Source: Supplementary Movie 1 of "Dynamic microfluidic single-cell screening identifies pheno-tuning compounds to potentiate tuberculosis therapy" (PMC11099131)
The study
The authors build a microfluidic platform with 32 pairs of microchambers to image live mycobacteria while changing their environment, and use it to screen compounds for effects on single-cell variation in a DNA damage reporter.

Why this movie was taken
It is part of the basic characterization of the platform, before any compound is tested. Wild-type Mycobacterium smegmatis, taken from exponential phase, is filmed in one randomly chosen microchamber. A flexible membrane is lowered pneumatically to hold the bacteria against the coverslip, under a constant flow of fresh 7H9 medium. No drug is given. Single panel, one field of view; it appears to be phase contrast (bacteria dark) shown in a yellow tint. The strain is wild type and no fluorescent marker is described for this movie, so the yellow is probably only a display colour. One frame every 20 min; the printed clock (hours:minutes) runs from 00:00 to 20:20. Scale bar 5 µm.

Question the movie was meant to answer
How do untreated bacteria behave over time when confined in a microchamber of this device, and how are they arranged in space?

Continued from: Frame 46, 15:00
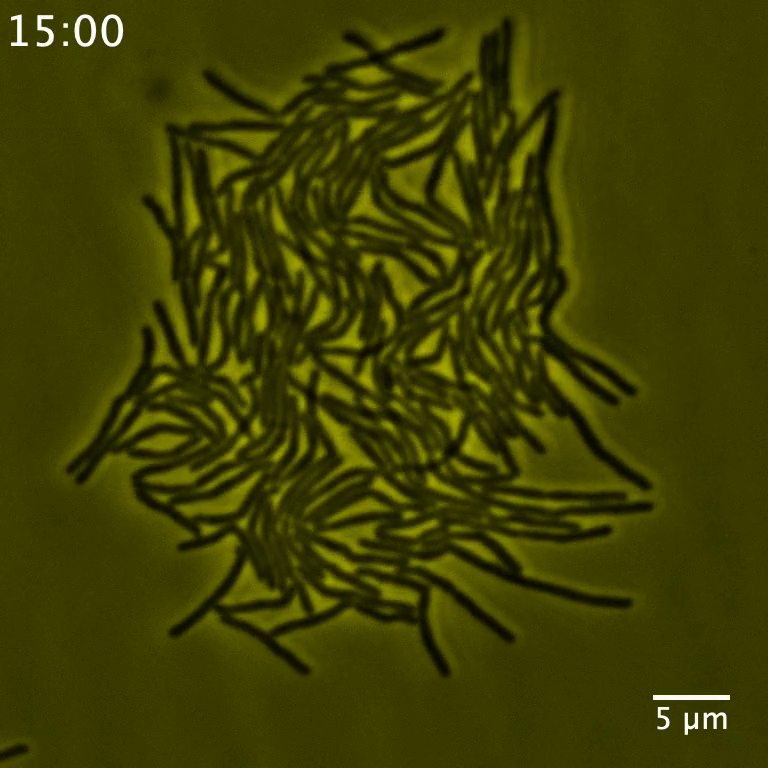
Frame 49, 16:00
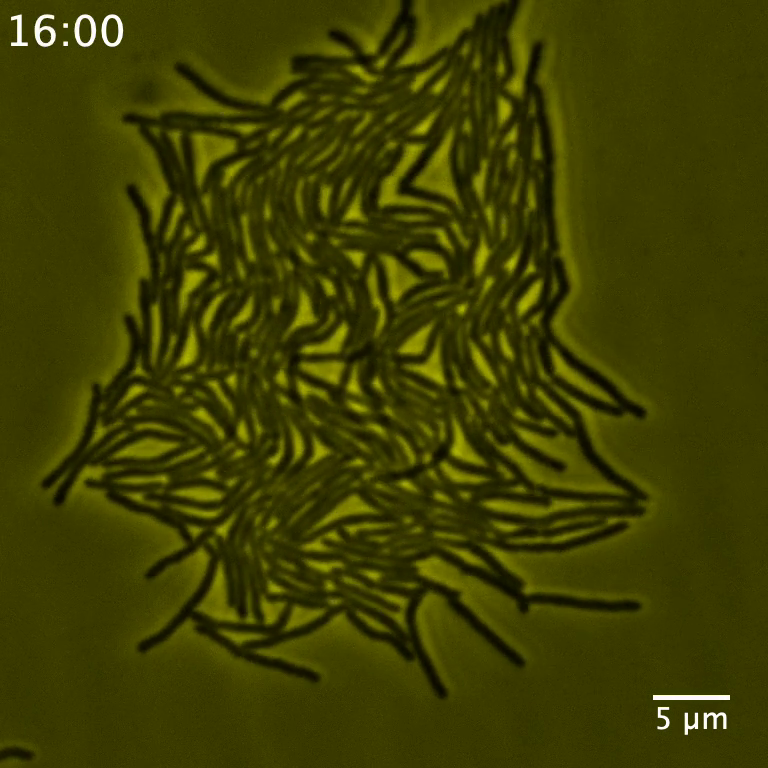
The colony refills much of the space opened by the earlier loosening. Core gaps narrow gradually and rods pack into wavy, aligned bands, as expected if growth rebuilds compression. Outward advance is modest: after allowing for drift, left-flank tips move about 1-2 µm.

Siblings continue to separate. Beside an upper-core gap, a bent pair changes little by 15:20, then folds from roughly 125° to 70° by 15:40, probably by further wall failure at its hinge or a push. On the lower right, a chain comes out of line by 15:40, and its outer rod, about 7 µm, ends beside its neighbour's overhang. At the top, a rod swings steeply upward between 15:40 and 16:00, again compatible with snapping.

On the right, several long rods' tips converge around lens-shaped gaps, so bundles can also regroup, perhaps through surface adhesion. The far-corner rod stays and bends, making growth from a cell beyond the field more plausible than passing debris. The dark rod still crosses the lower mass.

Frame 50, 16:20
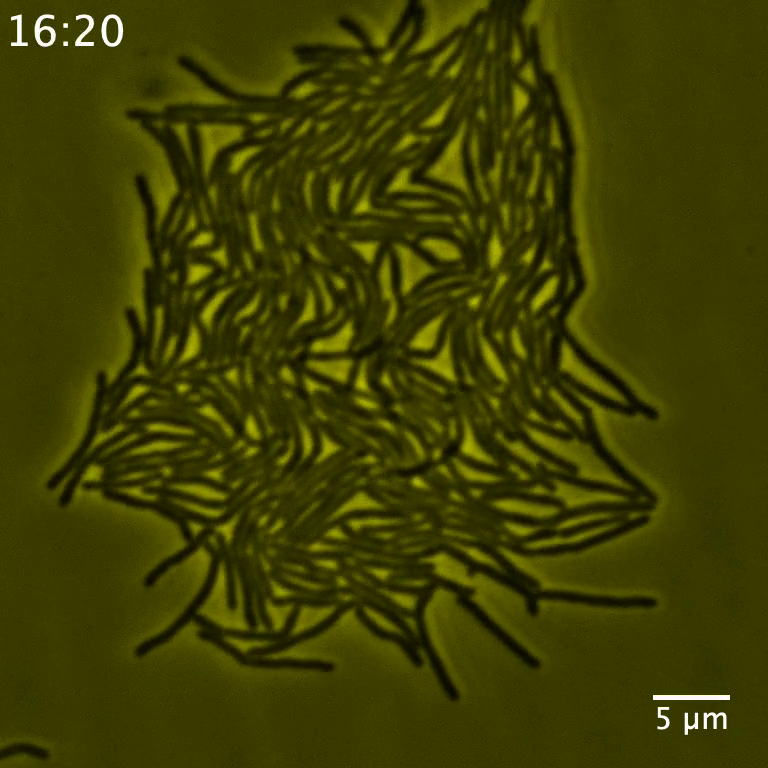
The colony is still expanding, and growth from within is now bowing its upper right flank outward. After allowing for drift, the aligned outer rods there advance about 1 µm and their edge becomes more convex, while the bundle just above, which already reached the field's top edge at 15:40, pushes further past it. These end-to-end cells probably act as a flexible rim, carried outward by rods elongating behind it.

Inside, the rods beside the bent pair in the upper core press in and close most of the gap along its upper arm, yet its hinge stays near 70°. Neighbour contact alone does not fold this pair further, so its earlier step fits wall failure better than slow crowding, although one interval is weak evidence.

On the lower left flank, the outer segment of an attached pair swings about 10° toward the colony, so hinges there remain flexible. Other core gaps and dark crossings persist; the layer is still not flat.

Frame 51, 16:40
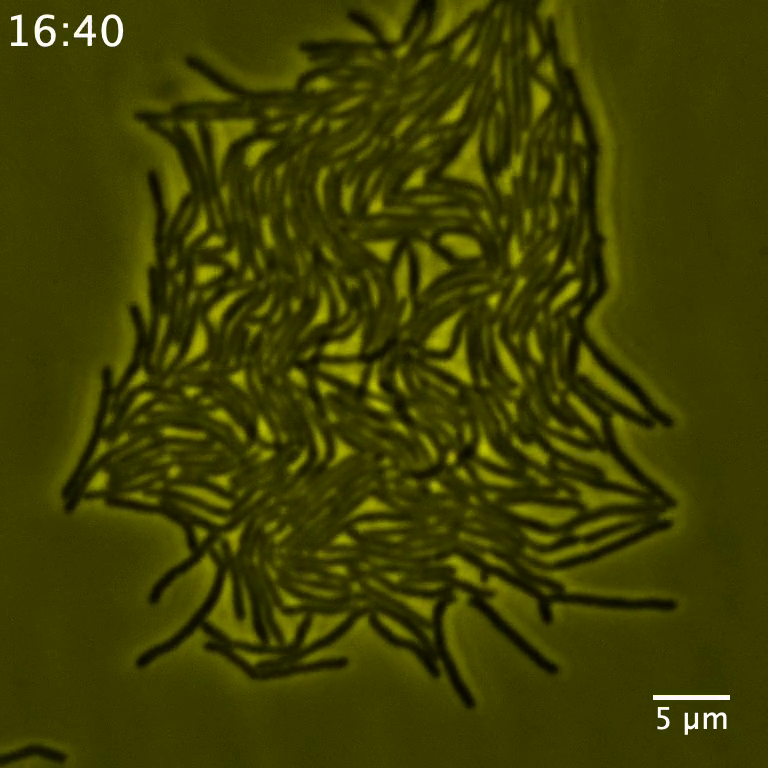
The colony keeps growing smoothly, with its core packing tighter and its edge creeping outward rather than releasing strain in a burst. The far-corner rod shifts about 1 µm with the colony, so most apparent motion is drift. Relative to it, the upper right rim and upper left tips each advance only about 0.5 µm, a plausible step for 20 minutes of growth within the mass.

In the upper core, the rods just below the bent pair press together, squeezing the long gap between them to a slit. The pair's lower arm now bows while its hinge barely changes, so neighbours seem to be bending the cells rather than folding the hinge, in line with my last note. Nearby, space opens beside an upright rod's end, showing that compression is uneven.

On the lower left flank, the outer segment of the attached pair swings further inward until its tip meets its neighbour's, so that hinge is still yielding, probably to a push or surface adhesion. The dark crossings persist.

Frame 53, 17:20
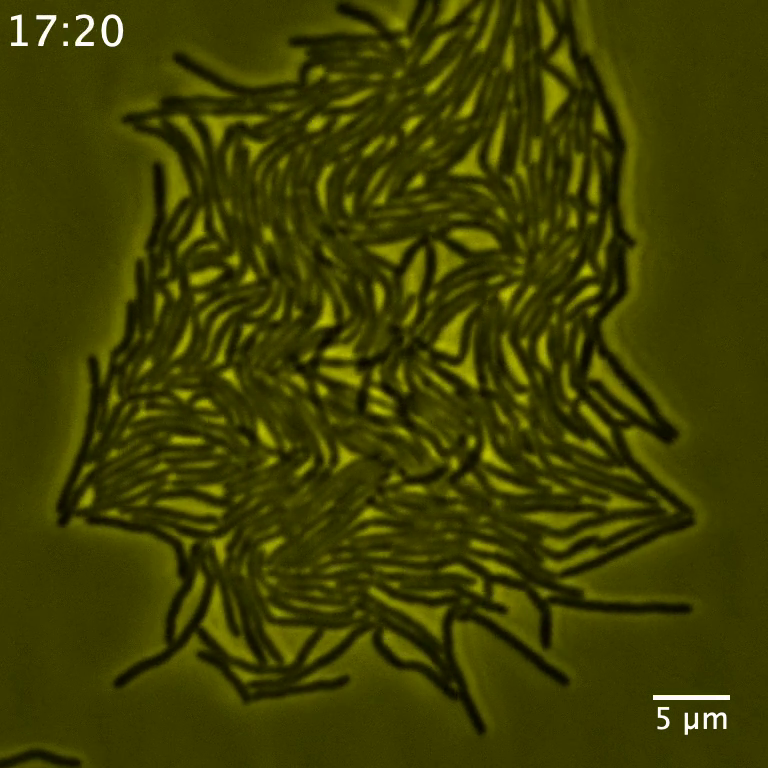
The colony is still expanding, and different cells accommodate that growth by buckling, swinging or regrouping. The far-corner rod's bend stays almost fixed while its visible outer segment lengthens in two steps from about 1.9 to 2.8 µm. This favours growth in place over debris, though sliding could contribute. Drift is therefore small here, so the 1-2 µm advance of the right rim and lower tips is mostly real expansion.

On the lower edge, one rod bows away from its neighbour while both ends stay in contact, opening a lens-shaped gap; this is good evidence for buckling under growth pressure. At the lower left, a projecting rod swings roughly 30° over two intervals, too gradual for a single snap, until it meets its neighbour. On the right flank, free tips converge and touch, again compatible with adhesion.

In the upper core, the triangular gap shrinks, but two upright rods separate from about 1 to 2 µm as one kinks mid-length, probably at a septum. Dark crossings persist.

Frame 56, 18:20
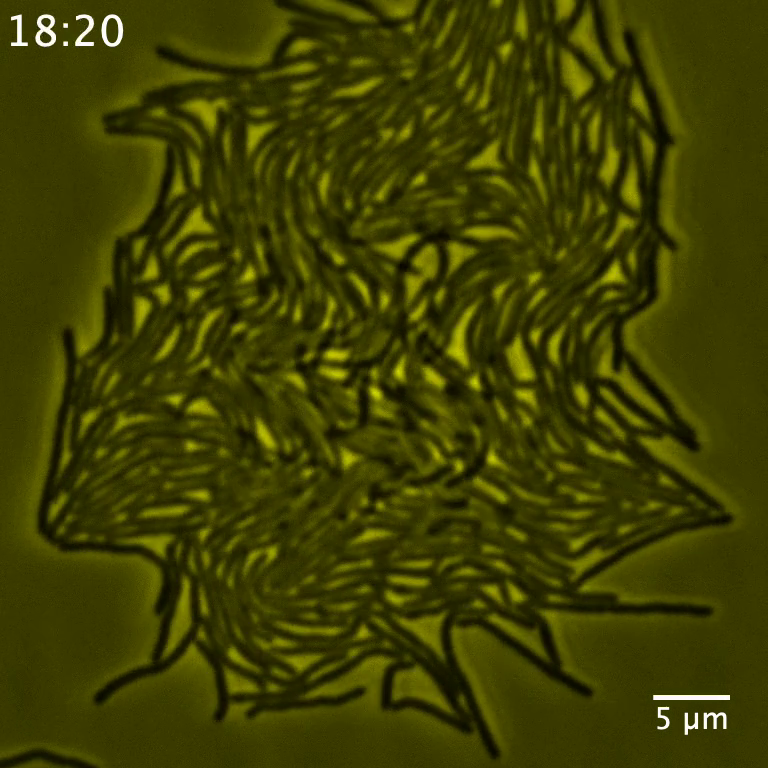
The colony is still converting nutrients into outward growth. The far-corner rod's bend stays put, so drift is negligible, while its outer segment lengthens from about 2.8 to at least 3.8 µm, where its tip meets the field's edge. The colony's left tips advance roughly 1.4 µm and the right rim and right tip about 2.5 µm, perhaps because resistance is uneven.

On the lower edge, the rod I took as a clean case of buckling sharpens stepwise into a near-right-angled corner. A division hinge now seems likely there, so compression may have bent an already weakened junction. At the lower left, a pair's shared corner opens into two ends by 18:00 and one rod swings steeper, probably as its wall bridge fails.

In the upper core, two upright rods bow into an arch, and a short end now protrudes at the left one's kink, supporting a septum. The gap below right of them narrows to a slit. Small dark overlaps multiply in the central core, suggesting that crowding is tilting or stacking cell ends, although a focus change could contribute.

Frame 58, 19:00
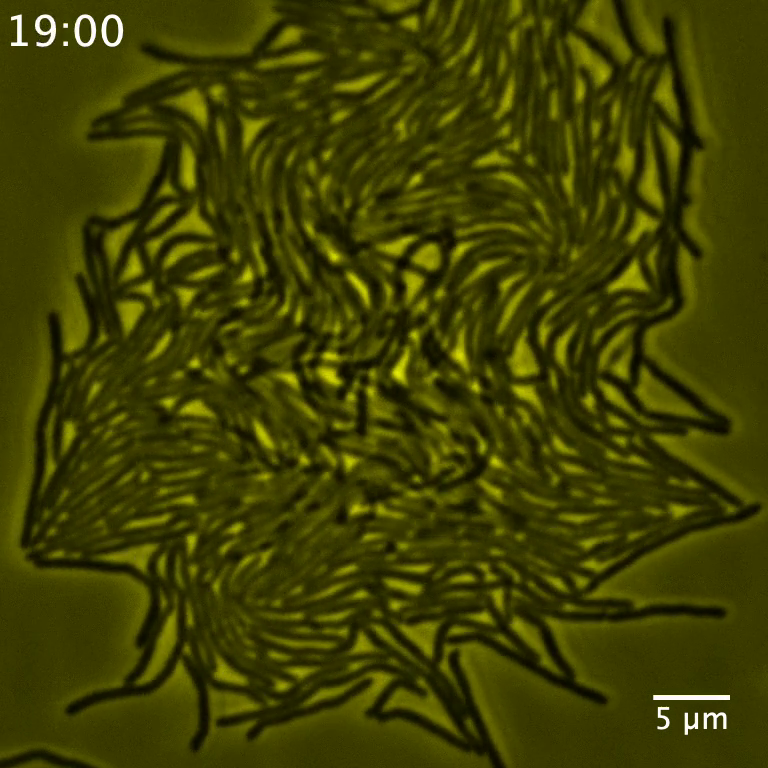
The colony keeps expanding as attached chains give way. The far-corner rod's bend stays fixed, so the advance is real: about 2 µm at the right rim and right tip, and about 1.3 µm at the lower left tip.

On the lower edge, a curved chain parts by 18:40, leaving its long straight rod with a free upper end, probably as a wall bridge fails. Nearby, the near-right-angled corner tightens to roughly 75°, further supporting a hinge over simple buckling. After 18:40, a left-flank chain jumps outward into an elbow, and a right-flank rod swings about 25° from its neighbour while their outer tips stay together. That contact could be adhesion or a sibling hinge.

In the upper right mass, tightly packed rods curve around a point where their ends converge, as expected when stiff, aligned cells meet from several directions. The triangular gap behind the right rim widens, so rods do not push that rim evenly. Dark overlaps persist in the core.

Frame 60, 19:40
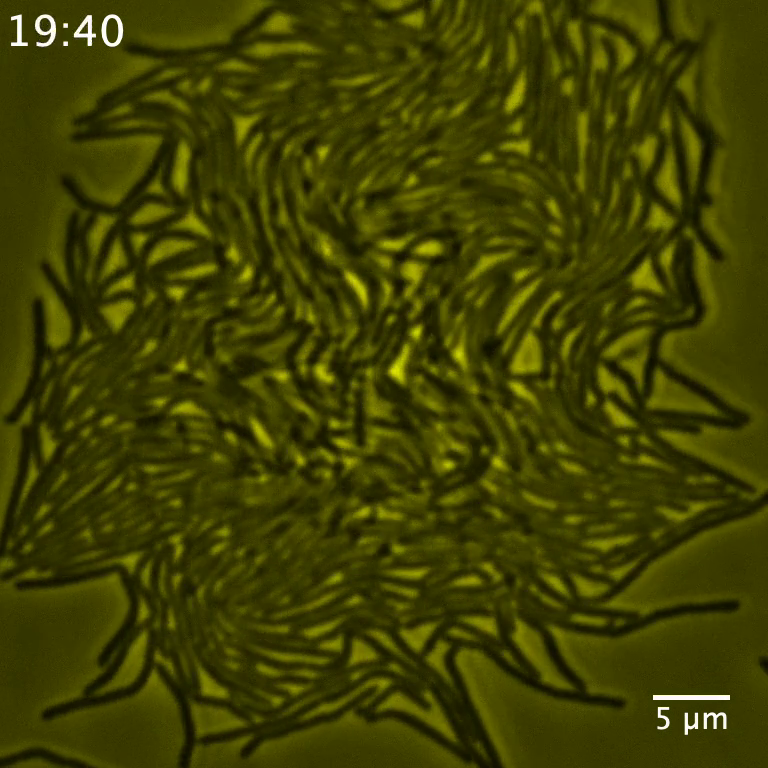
The colony is still expanding, and growth is pulling its edge chains apart. The far-corner rod's bend stays fixed, so the advances are real: about 1.2 µm at the right rim and its V, and about 2 µm at the lower left tip. On the left flank, the elbow noted earlier parts by 19:20, and by 19:40 its upper rod's free end projects past the lower one. The long upright chain below comes out of line, its upper rod overhanging outward. Outward pressure probably stretched both chains until wall bridges or sibling contacts failed.

A peripheral cell at the upper right also loses phase density abruptly. It is dark at 19:00, but by 19:20 only a faint rod-shaped outline remains, which moves outward with the rim by 19:40. This fits lysis leaving an empty wall, possibly an isolated death in untreated culture, although lifting out of focus cannot be excluded.

In the upper core, the rounded gap flattens as its neighbours press in, while the central dark crossings persist.

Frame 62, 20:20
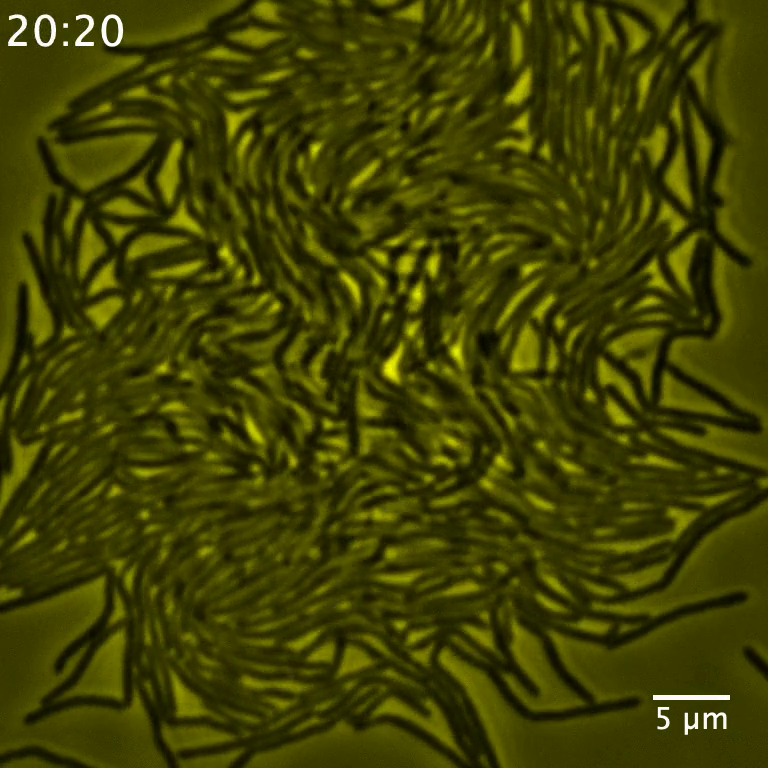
The colony is still expanding at the end of the movie, and its edge keeps folding at discrete points. The rod at the lower left corner stays fixed, so the 1-2 µm advances at the left and right tips are growth. At the lower left, a smooth curve becomes a near-right-angled corner by 20:00, and on the lower edge a long rod kinks into an elbow, both probably V-snapping. The lower right chain bends more slowly, bowing by 20:00 and showing a corner by 20:20, as expected if pressure from within bends a weakened junction. The parted left-flank rod swings steeply outward.

In the core, dark crossings break up the rounded gap, and one spot darkens, probably stacked or tilted cells. At the upper right, the pale cell outline persists, which favours lysis.

Over about 20 hours, untreated cells sustained growth from a small clump to a crowded colony of locally aligned bundles, splayed at its edge. The membrane kept it mostly one spread layer, in which most rods could be told apart once the early crossings opened out. The layer was never perfectly flat, and overlaps multiplied again in the late core, so individual cells are easiest to follow before then and near the edge.

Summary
*M. smegmatis* grows by lengthening, septating and tearing apart its stiff outer wall. Siblings often remain hinged, so growth builds folded chains as well as new cells. Half a dozen or more founders (00:00) were lengthening and folding by 01:20-02:40, with no visible arrest after loading. Total visible cell length rose about eightfold by 10:00, a doubling roughly every 3.3 hours, and kept a similar pace to 14:20. By 10:00 a crossed, crowded core carried splayed peripheral rods. By 14:20 most descendants lay in locally aligned bundles whose rods bowed around gaps, probably under growth pressure. Packing loosened in three colony-wide jumps (10:20-10:40, 12:20-12:40, 14:40-15:00), perhaps as stored strain was released, although membrane or flow disturbances could also do this. Growth then refilled many gaps by 16:40. The edge kept advancing and hinging to 20:20, when the colony overran the field and overlaps darkened its core. Inheritance of older poles probably contributes to unequal sister growth, but poles and wall insertion were not labelled.

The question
Untreated bacteria survive confinement, grow and divide for 20 hours, building one spreading microcolony, apart from rods seen later near the field's corners. They arrange themselves mainly as a flat sheet of aligned, curving bundles with gaps and a splayed rim. Early crossings (00:00, 10:00) spread substantially: at 14:20 and 16:40 most rods are individually visible, although crossings persist and probable stacking increases by 20:20. The movie answers clearly for sustained growth and overall arrangement, but only partly for growth rate, lineage and strict layering. It shows one chamber without cell counts, the 08:00 frame shows no bacteria, and the colony reaches the field's edge from about 15:40, so late growth cannot be totalled.

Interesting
1. Sibling separation varies. One pair seemed to part by 08:20, while the large bent arm stayed nearly straight for hours before kinking by 13:40. In other work, *M. smegmatis* sisters snap apart within tens of milliseconds, into a V or still in line, and confinement favours the straight mode (PMC4999543), so such a chain may hide finished divisions. Its elbow, formed at 06:00, may be a bent cell rather than a lasting hinge. I am fairly certain of the variation, not of its cause. Label septa and wall, and alter RipA-type hydrolase levels.

2. Crowding may be relieved in jumps, then out of plane. In each of the three jumps about 70-80% of the tracked colony regions shifted markedly, against about 20-35% in neighbouring intervals. None followed 15:00, and dark overlaps multiplied in the core after about 18:00. In *E. coli*, compression in a growing colony drives cells out of the plane (PMC4208374). The jumps are certain; whether cells or the chamber cause them is not, and a focus change could add to the late darkening. Log membrane pressure and flow, image neighbouring chambers together for simultaneous jumps, and take z-stacks with a membrane dye.

3. One rim cell lost density between 19:00 and 19:20, leaving a pale outline to 20:20. This could be spontaneous lysis, relevant to baseline single-cell variation. I think it likely but unproven. Add propidium iodide and cytoplasmic GFP, and score many untreated chambers.

